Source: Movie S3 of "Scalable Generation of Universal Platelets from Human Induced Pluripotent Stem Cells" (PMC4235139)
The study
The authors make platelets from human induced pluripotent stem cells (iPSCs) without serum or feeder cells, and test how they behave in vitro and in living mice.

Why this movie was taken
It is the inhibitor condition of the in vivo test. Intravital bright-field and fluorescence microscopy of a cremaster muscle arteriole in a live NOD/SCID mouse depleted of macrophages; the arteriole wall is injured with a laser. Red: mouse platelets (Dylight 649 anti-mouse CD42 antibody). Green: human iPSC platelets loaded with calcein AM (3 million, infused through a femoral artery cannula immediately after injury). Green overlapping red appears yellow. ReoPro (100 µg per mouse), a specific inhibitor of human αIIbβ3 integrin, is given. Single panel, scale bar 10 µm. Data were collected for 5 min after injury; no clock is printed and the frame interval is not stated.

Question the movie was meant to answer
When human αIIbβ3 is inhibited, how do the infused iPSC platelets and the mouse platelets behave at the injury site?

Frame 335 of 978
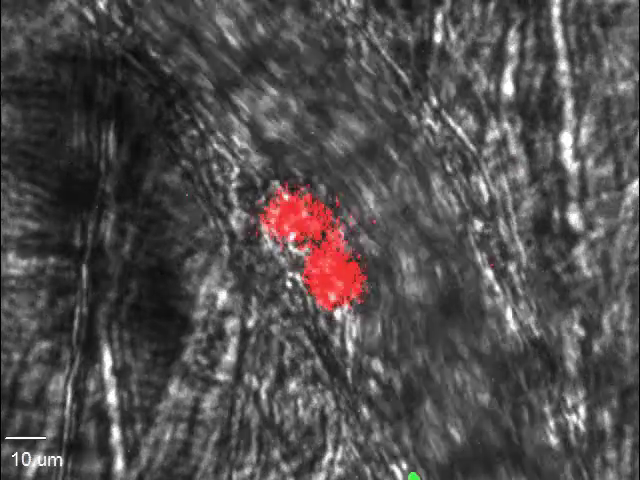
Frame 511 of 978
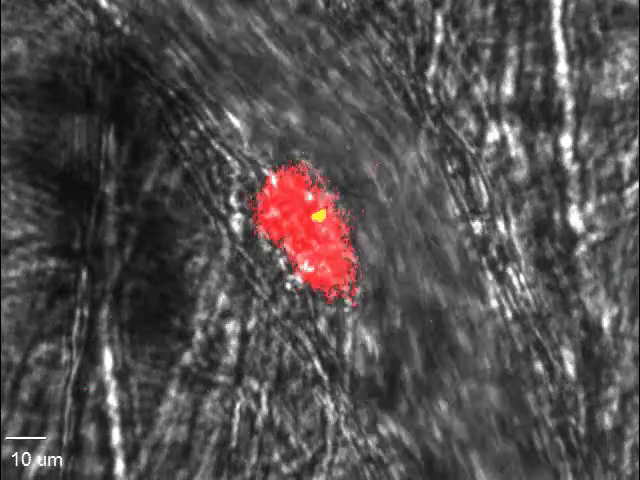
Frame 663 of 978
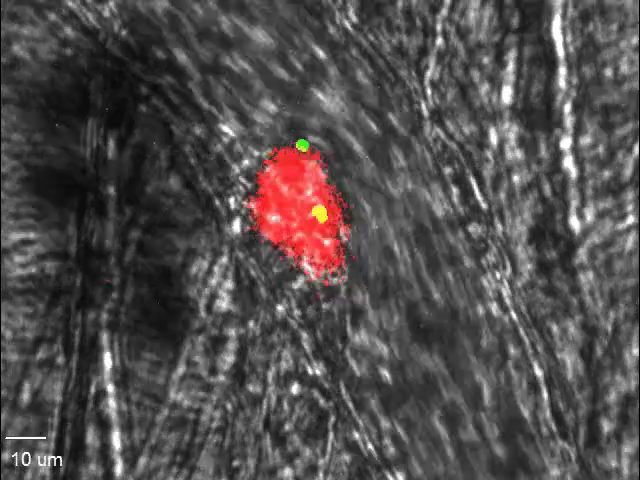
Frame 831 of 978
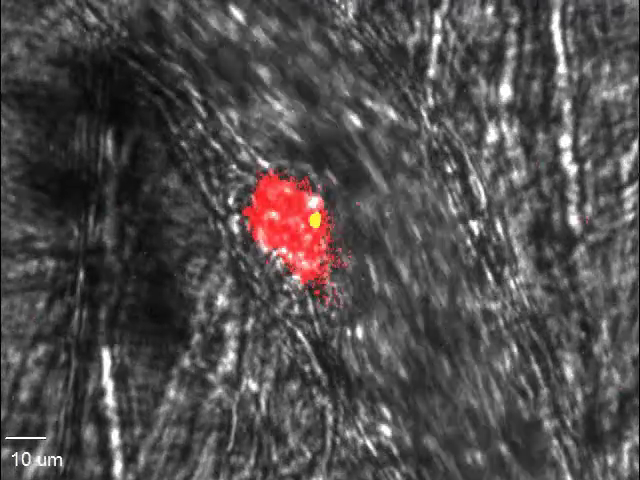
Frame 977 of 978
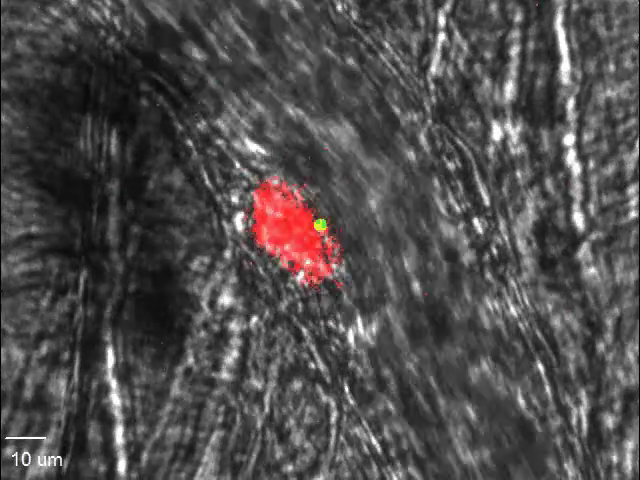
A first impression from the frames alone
A human platelet with its αIIbβ3 supposedly blocked outlasts the mouse platelets on its lumen side. Frames: after about frame 530 the calcein-positive body stays at nearly one position while the CD42 mass shrinks by roughly a third from its peak. The lumen edge recedes until, in frames 921-977, it passes through the human cell, which ends partly free of CD42 overlap. Known: ReoPro should weaken human platelet cohesion and largely spare the mouse integrin, so the human cell would be expected to leave first. Inference: the cell may sit on the boundary between stable core and loose shell, or be anchored through GPIb-VWF, collagen receptors, fibrin or physical trapping. The notes describe the exposure, but not that the cell survives erosion that removed competent host platelets, nor that the edge stops at it.

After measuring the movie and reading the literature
One human platelet stays as clot edge recedes
In one mouse clot treated with a drug against human platelet adhesion, one of three human platelets that visibly held on to the clot surface became covered by mouse platelets and was still there when the clot's outer edge shrank back to it; why it was held was not tested.

Does a human platelet with αIIbβ3 supposedly blocked survive erosion that removes mouse platelets? In this movie one did, but 2 of 3 human bodies seen in sustained contact with the thrombus did not: one left the lumen edge after frames 597-611, another the upstream tip after 657-675. The tests that would decide the cause (drug occupancy, a core or fibrin marker, depth, GPIb blockade) cannot be run on these data.

What is seen is this. The cell lands on the lumen face at about frame 340 and shifts about 5 µm wallward while CD42 signal covers it. From frame 500 it holds its place after registration. Thrombus area falls 37% from its peak, and the lumen edge in front of the cell retreats from about 25 to 7 px from a fixed point near its centre, leaving it partly outside red. Flat red intensity makes bleaching unlikely, but bright-field did not independently confirm material loss. Two signal gaps make identity likely, not certain.

The edge does not demonstrably stop at the cell. It is already level with or behind it nearby, and still receding when the movie ends.

I first thought that the last platelets in were simply the first out. The test supports this only weakly: 56% of the area present at landing remains against 43% of area added later, and 40% of lost area was old. Shifting the old footprint with the cell gives a cleaner split, but bright-field texture in the core did not move with the cell. The cell may have moved within the mass, or lie at another depth.

Without inhibitor, a second thrombus also shrinks by about half. Of 8 human-occupied sites, 3 stay mostly occupied, and none of the 3 nearest the lumen does. Retention therefore needs no inhibitor, while re-exposure of a surface-landed platelet was seen only once.

The source paper shows what appears to be this cell in Figure 6C, and plots about two retained platelets per thrombus under ReoPro, without later persistence. Fig S6 concerns circulation only. Detachment of a loose shell from a packed core, and growth followed by shrinkage, are in print.

Verdict: a real single event, best read as ordinary loss of outer thrombus around a platelet in firmer material. An αIIbβ3-independent hold is possible but untested.

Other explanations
Incomplete ReoPro occupancy or residual αIIbβ3 function (25-40%, can hold together with the main reading): the paper's residual is about 2 per thrombus; occupancy was not measured, and text and legend differ on dosing.
Trapping, fibrin, GPIb-VWF or collagen-receptor hold (30-40%, also compatible): the cell was overgrown soon after landing; no blocker or label tests it.
Projection or depth (about 25%): cell above or below the mouse layer. Gradual yellowing and later re-greening argue against; the single plane, the motion relative to bright-field texture and the signal gaps leave it open.
Different cell after the gaps (about 10%): same registered place argues against; the second gap is unexplained.
Focus, threshold or bleaching giving the edge loss (about 10%): flat intensity and steady recession argue against; the bright-field test was inconclusive.
Fragment or doublet rather than a platelet (about 10%): about 3.5-4 µm across; no human marker besides calcein.

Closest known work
Nearest opened: PMC9604507, a review stating that loosely adhered shell platelets often detach from the packed core and that αIIbβ3 antagonists reverse aggregation. Same: loss of the outer part. Left as new: one calcein-labelled human platelet, under a human-specific αIIbβ3 blocker, followed through cover and re-exposure in a mouse thrombus.
PMC13004377 (opened): model and cited in vivo data of growth, shrinkage, stabilisation in laser-injury thrombi; no human platelets.
PMC5576334 (opened): β3-mutant, calcein-labelled transfused platelets and unstable thrombi; carotid, population level.
PMC4235139 (source, opened): same cell in Fig 6C and the residual count; no later time course.
PMC3682094 (abstract only): abciximab destabilises aggregates in vitro.
The primary core-shell and hESC-platelet papers (Lu et al. 2011) were not opened: the two ids that I guessed were not in the open collection.

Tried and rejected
Edge stops at the cell: not shown. Strict last-in-first-out loss, which my first draft asserted: only weakly supported (56% against 43% retention), and joint motion with the mass not supported by bright-field texture. First draft's 'constant 53-54 px' to the wall edge: selected bins; full range 49-60 px. Bleaching: unlikely, flat intensity. Drift: removed by registration. Flow in vacated rim: inconclusive. Need for ReoPro: retention in a shrinking thrombus also occurs without it. Bin 595-618 of the cell track was contaminated by a second human body and not used.

